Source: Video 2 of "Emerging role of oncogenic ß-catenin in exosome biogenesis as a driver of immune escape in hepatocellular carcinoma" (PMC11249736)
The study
The authors use human liver cancer cell lines to test whether oncogenic (mutated) ß-catenin affects the exosome pathway and communication between tumour and immune cells. HepG2 cells carry mutated ß-catenin alongside the wild-type form.

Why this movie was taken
It is the knockdown condition of a pair; Video 1 is the control shRNA. These living HepG2 cells carry a doxycycline-inducible shRNA against the mutated ß-catenin only, and express CD63-pHluorin, a pH-sensitive green reporter on an exosome marker protein. It is dim inside acidic compartments and brightens at neutral pH, so it is used to detect fusion of multivesicular bodies with the plasma membrane. Single greyscale panel, TIRF microscopy (100x objective, penetration depth set to 100 nm, so mainly the cell surface next to the coverslip), 37 °C. Fluorescence was bleached with strong laser light before recording. Recorded for 2 min, at 10 Hz according to the methods; the file's frames include many repeats. No clock or scale bar in the frames.

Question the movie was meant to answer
When mutated ß-catenin is depleted, do fusion events occur at the cell surface, where and how often, for comparison with the control?

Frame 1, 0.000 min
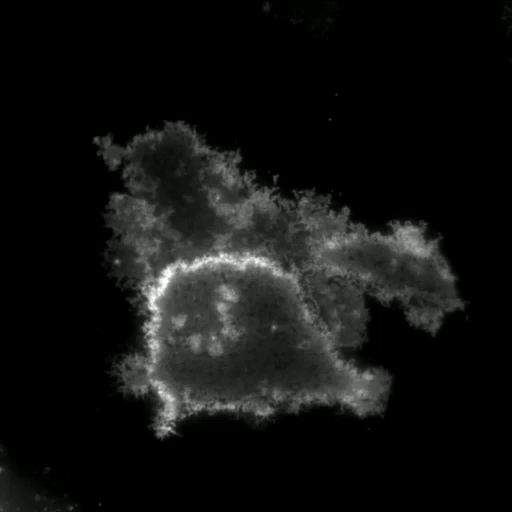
These HepG2 cells sort CD63 onto multivesicular bodies, late endosomes that hold small internal vesicles. When such a body fuses with the plasma membrane instead of a lysosome, it releases those vesicles as exosomes. CD63-pHluorin is quenched in the acidic lumen and brightens once fusion opens it to neutral medium, so exocytosis should appear as a sudden local flash that then spreads or lingers. The experiment asks whether, where and how often this happens when mutated ß-catenin is depleted while the wild-type protein remains.

At the start, a small cluster of cells is attached to the coverslip, and CD63-pHluorin already at neutral pH outlines their basal membranes despite the bleaching. One cell dominates, with a broad, dim base and a bright, ragged border against its neighbours and free edges. That border probably reflects folded or overlapping membrane, perhaps with unbleached reporter diffusing in from the sides. Irregular bright patches beneath this cell could be closely apposed or folded membrane, or CD63-rich deposits from earlier release. Its dimmer neighbours may express less reporter or adhere less closely. A compact bright spot away from the patches could be a recent fusion site, but a single frame cannot separate that from a stable CD63 cluster, so no fusion can be scored yet.

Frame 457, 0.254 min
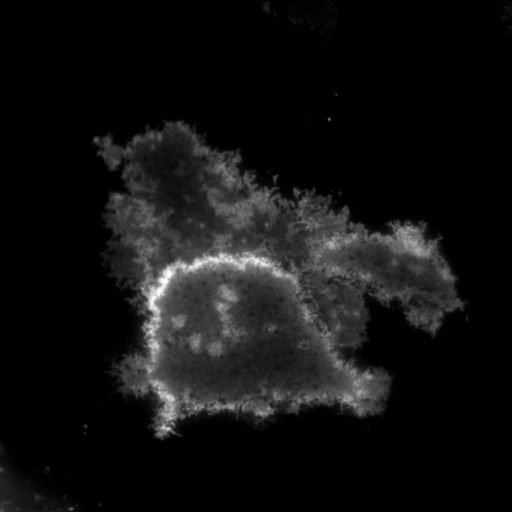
Multivesicular bodies are probably fusing with the basal membrane from the first seconds, despite depletion of mutated ß-catenin. About a dozen CD63-pHluorin flares arise under several cells in 15 s: first at the dominant cell's lower left, then in its lower right extension, under the dim neighbour above, and between the central patches and the right-hand border. The brightest two open almost together at about 12.5 s, one in the dominant cell and one in the dim neighbour. Each appears within a few tenths of a second, then loses about half its brightness in roughly 1 s while a faint halo widens around it. That spread fits CD63 entering the plasma membrane after a pore neutralises the lumen, better than a neutral vesicle merely drifting into the thin TIRF layer.

The compact spot noted at the start halves over about 5 s, favouring recent fusion over a stable cluster. The dominant cell's bright flare opens almost beside its remnant, hinting at a repeatedly used release site. The larger patches and ragged borders keep their shape, so they are probably standing membrane structure or older deposits.

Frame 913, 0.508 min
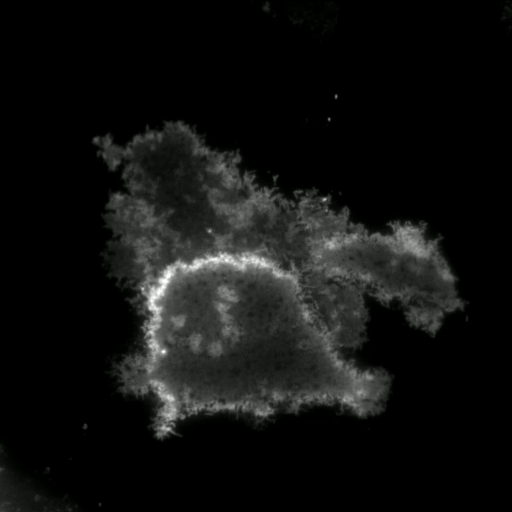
Multivesicular bodies probably keep fusing with the basal membrane at much the same pace, in nearly every cell of the cluster, while mutated ß-catenin is depleted. CD63-pHluorin flares near the dominant cell's lower left edge, at the inner end of the right-hand neighbour, and beside the patches. A bright one then opens near the earlier release site in the dominant cell and falls to about a third within 2.5 s. It is displaced from the earlier flare by several spot widths, so a second compartment using the same zone is likelier than one pore reopening. In HeLa cells the SNAREs SNAP23 and syntaxin-4 support this fusion (PMC5839777); such machinery may be concentrated here.

Flares in the small right-hand cell and in the upper part of the dim neighbour follow. One near the dominant cell's lower left corner fades more slowly, losing about half in 2.5 to 3 s. As it does, three more open within about a second, just inside that cell's left border, under a neighbour and at the cluster's free edge; they are still bright at the end, so their decay is open. The patches and borders keep their shape while the patches dim gradually, and whether depletion alters the rate needs the control.

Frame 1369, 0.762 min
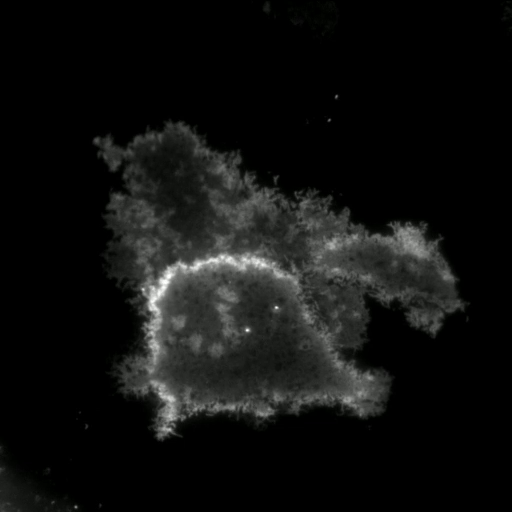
Multivesicular bodies probably keep fusing with the basal membrane without a pause while mutated ß-catenin is depleted. The three candidates left open earlier all fade to about half within 1 to 2 s, which strengthens their reading as exocytosis. About 6 s later CD63-pHluorin flares under the dominant cell above the patches, and within a second one of the brightest flares so far opens in the dim neighbour, close to that neighbour's earlier sites. Weaker flares follow in this neighbour, in the lower right extension and at the inner end of the right-hand neighbour, where one had opened about 25 s before.

Two bright flares then arise 0.8 s apart under the dominant cell, between the central patches and its right-hand border. Their separation suggests two compartments opening independently; because flares somewhere in the cluster come every second or two, chance can explain such a pair without a shared trigger such as a calcium rise. A weaker flare opens in the same zone about a second before them, but is offset. The newest flare has shown little decay yet. Repeated use of the same few zones, rather than synchrony, is the clearer pattern.

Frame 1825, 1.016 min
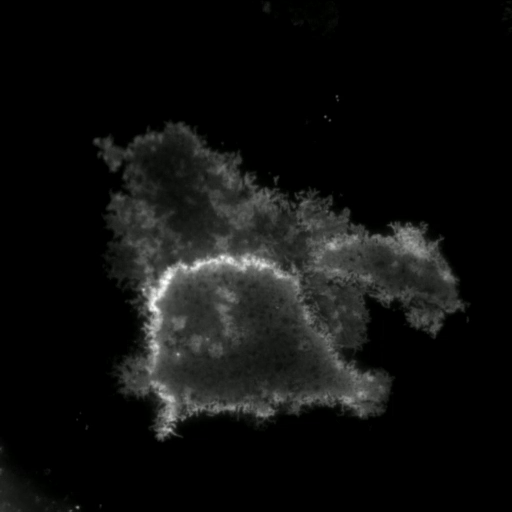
Multivesicular bodies probably continue to fuse with the basal membrane while mutated ß-catenin is depleted, and their CD63 spreads at somewhat different speeds. Of the paired flares, the one nearer the central patches loses half its peak in little over a second; the one nearer the right-hand border takes about 3 s and leaves a faint compact remnant. Both are surrounded by a widening halo as they fade, as expected if CD63 diffuses into the plasma membrane, while the remnant may be exosomes or CD63 held at the release site.

A flare then appears in the thin protrusion beyond the dominant cell's left border and halves over about 2.5 s. At about 55.6 s CD63-pHluorin appears under that cell's lower left, pauses, climbs to its peak over about 1 s, then takes more than 2 s to halve. The stepped rise could be a pore that widens, two fusions in quick succession, or a neutral vesicle moving deeper into the TIRF field. Within a second of its peak three more flares open, a bright one among the patches, one in the dim neighbour and one in the lower right extension. Release is therefore spread over several cells, and no single site accounts for it.

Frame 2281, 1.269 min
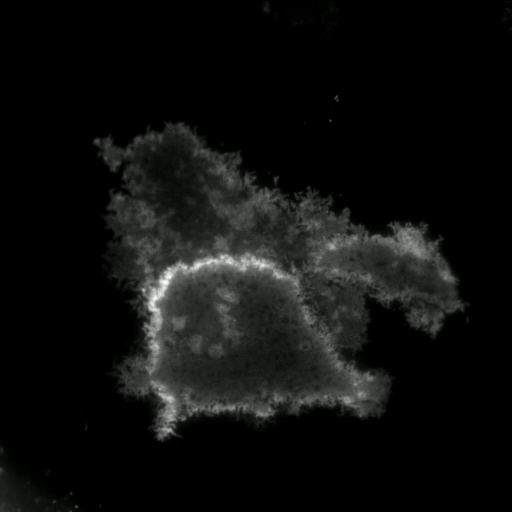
Multivesicular bodies probably fuse at an unchanged pace, first mainly in the neighbouring cells, while mutated ß-catenin is depleted. CD63-pHluorin flares at two separate points in the dim membrane above the dominant cell within about a second of each other, and both halve in about 1 s. Another opens at the inner end of the right-hand neighbour, a site used at least twice before, and fades over about 2 s. Flares in such dim membrane show that it still lies within reach of the TIRF field, so low surface reporter may explain its dimness better than poor adhesion.

The lower-left site in the dominant cell keeps fading over several seconds, which fits slower clearance of CD63 or exosomes. For some seconds only weaker points show, including one beside the central patches that brightens over about 1 s, holds for about 2 s and dims. Modest flares then open at the dominant cell's upper right border, its lower left corner, in the dim neighbour just outside its upper border, and near the lower right extension. These last ones are weaker than those before, but release has not stopped; about ten flares in this interval match the earlier ones.

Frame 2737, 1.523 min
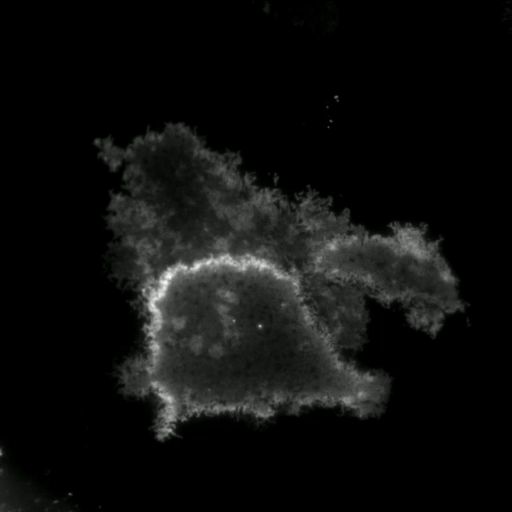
Multivesicular bodies probably go on fusing with the basal membrane at scattered times while mutated ß-catenin is depleted. A bright CD63-pHluorin flare opens in the dim neighbour above, halves within about 1 s, and is followed about 2 s later by two more in the same neighbour. Some 3 s after that, flares open almost together in this neighbour and just inside the dominant cell's left border, and then again at the much-used inner end of the right-hand neighbour. Two bright ones follow at about 88 s, one in the dim neighbour and one inside the dominant cell's right-hand border, with a weaker point in the small cell beyond. As they fade another opens between the central patches and that border.

Near-simultaneous flares in separate cells probably reflect chance, since events are frequent and local docking alone would not synchronise them. A point beside the central patches, seen faintly about 20 s earlier at the same place, returns at about 87 s, brightens over roughly 2.5 s and then holds. It behaves unlike the flares, perhaps a slowly opening pore or a neutral vesicle approaching the membrane. It and the newest flare have yet to show decay.

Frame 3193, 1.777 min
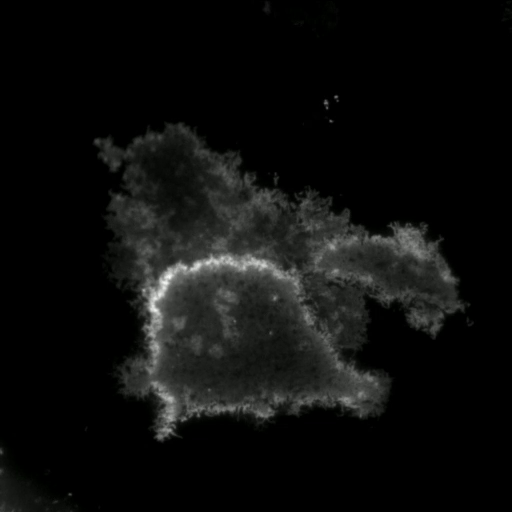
Multivesicular bodies probably go on fusing with the basal membrane, largely in zones already used, while mutated ß-catenin is depleted. The flare left open in the last interval, between the central patches and the right-hand border, fades within a few seconds, supporting exocytosis. CD63-pHluorin then flares clearly just inside the dominant cell's upper-left border, and 2 s later the brightest flare of the recording so far opens in the dim neighbour above, taking about 2 s to halve. As it fades, a second nearly as bright opens a short distance away in the same neighbour, and another at the edge of the central patches; both have mostly faded after 2.5 s.

The persistent point beside the patches behaves differently, peaking at about 95 s and dimming by half over the next 10 s. It may be exosomes or CD63 held at a release site, or a neutral vesicle docked there, so it is weaker evidence for fresh fusion. Two flares finally open together toward the dominant cell's right-hand border, near but offset from earlier sites, and lose almost half their brightness by the end. This suggests a favoured zone rather than one reopening compartment.

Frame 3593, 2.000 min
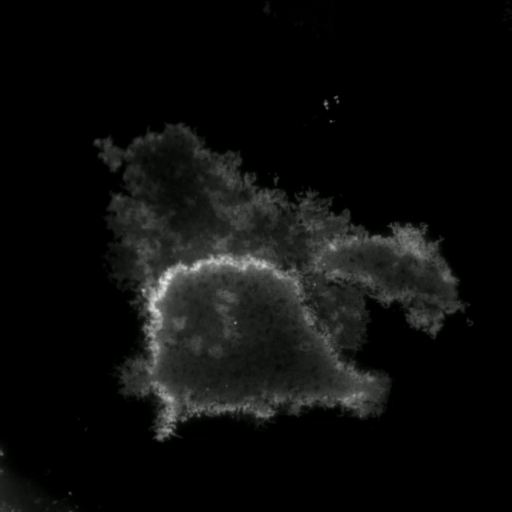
Multivesicular bodies probably keep fusing with the basal membrane to the end of the recording, so release persists under the knockdown condition. The two flares toward the dominant cell's right-hand border fade to faint remnants. CD63-pHluorin then flares in the left part of the dim neighbour, next in that neighbour just above the dominant cell and, at nearly the same moment, at the lower edge of the central patches. The last two fall to about a third within 2 s, as a brighter flare opens at the dominant cell's lower right corner. That one takes more than 3 s to halve, and a second opens beside it about 1.5 s later; only weak points appear afterwards.

The long-lived point beside the patches brightens for about 2 s near 108 s, dims, then brightens again over the last few seconds without moving away. This makes a simply clearing exosome deposit less likely; a docked compartment shifting in depth, or a pore repeatedly opening and closing, fits better. Release therefore continues across several cells, often in zones used before, but only comparison with the control can show whether depletion changed its rate.

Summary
HepG2 cells sort CD63 onto multivesicular bodies, whose fusion with the plasma membrane releases exosomes. Fusion neutralises the acidic lumen, so CD63-pHluorin flashes, then fades as CD63 spreads, vesicles leave or the compartment re-acidifies.

With mutated ß-catenin depleted, brief flares appeared throughout the 2 min against a stable basal membrane. Each rose within a few tenths of a second; the clear ones lost half their brightness in about 1.2 s (median) and kept about a quarter after 2.4 s, while a faint halo widened around them. They came at a steady pace, roughly 9 to 13 per 15 s across the cluster, with no lull and no bursts beyond chance. The dominant cell, the dim neighbour above it, the right-hand neighbours and the edge protrusions all took part. A few sites faded over several seconds, and one point beside the patches came and went. Borders and patches kept their shape; the border lost about a quarter of its brightness and the patches about half, as did the base around them, so bleaching probably explains it.

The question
Fusion events probably do occur after depletion. The best evidence is abrupt onset followed by outward spread, which a neutral vesicle drifting into the TIRF layer would not readily give. Automated counting found about 85 to 90 flares in the cluster, nearly 50 of them strong; the total depends on the threshold. They lie under the dominant cell, near its borders and under its neighbours, more clustered than random placement predicts.

Which compartment fuses is less certain. In HeLa cells CD63-pHluorin events lasted about 107 s on average, against about 2 s for the membrane cargo VAMP2 (PMC5839777). The short flares here could therefore be bodies releasing few retained exosomes, or smaller CD63 carriers inserting membrane.

In the single control recording the same criteria found about 60 flares, about 30 of them strong, over a slightly larger adherent area, and they faded more slowly (median half-time about 3.4 s). This pair therefore gives no sign that depletion reduces flare number, but one field per condition, with unknown reporter levels and knockdown efficiency, cannot establish a change in rate.

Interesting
1. The point beside the central patches first shows at about 1.13 min, dims, returns at about 1.45 min and lasts to the end, brightening and dimming in place. It may be a docked compartment changing depth, or a pore that flickers open. Confidence is moderate that it differs from the brief flares, low on mechanism. Alternating acidic and neutral medium, with a pH-insensitive tag on the same CD63, would separate pH from depth.

2. Flares recur in zones: about ten between the central patches and the dominant cell's right-hand border, at least as many in the dim neighbour just above that cell, and six at the inner end of the right-hand neighbour. This suggests favoured release zones, though uneven adhesion could also decide where flares are seen. Confidence is moderate on clustering, low on cause. Longer recordings with Rab27 or SNAP23 imaged alongside would check this.

3. Small CD63-pHluorin particles in the cell-free area above the cluster increase from two at 0 min to several by 2.0 min; new ones appear, some leave, and the rest stay within one small area. They could be shed vesicles caught on the substrate or on unseen membrane remnants, or drifting debris. Confidence is moderate on the increase, low on origin. A membrane dye and correlative electron microscopy would identify them.

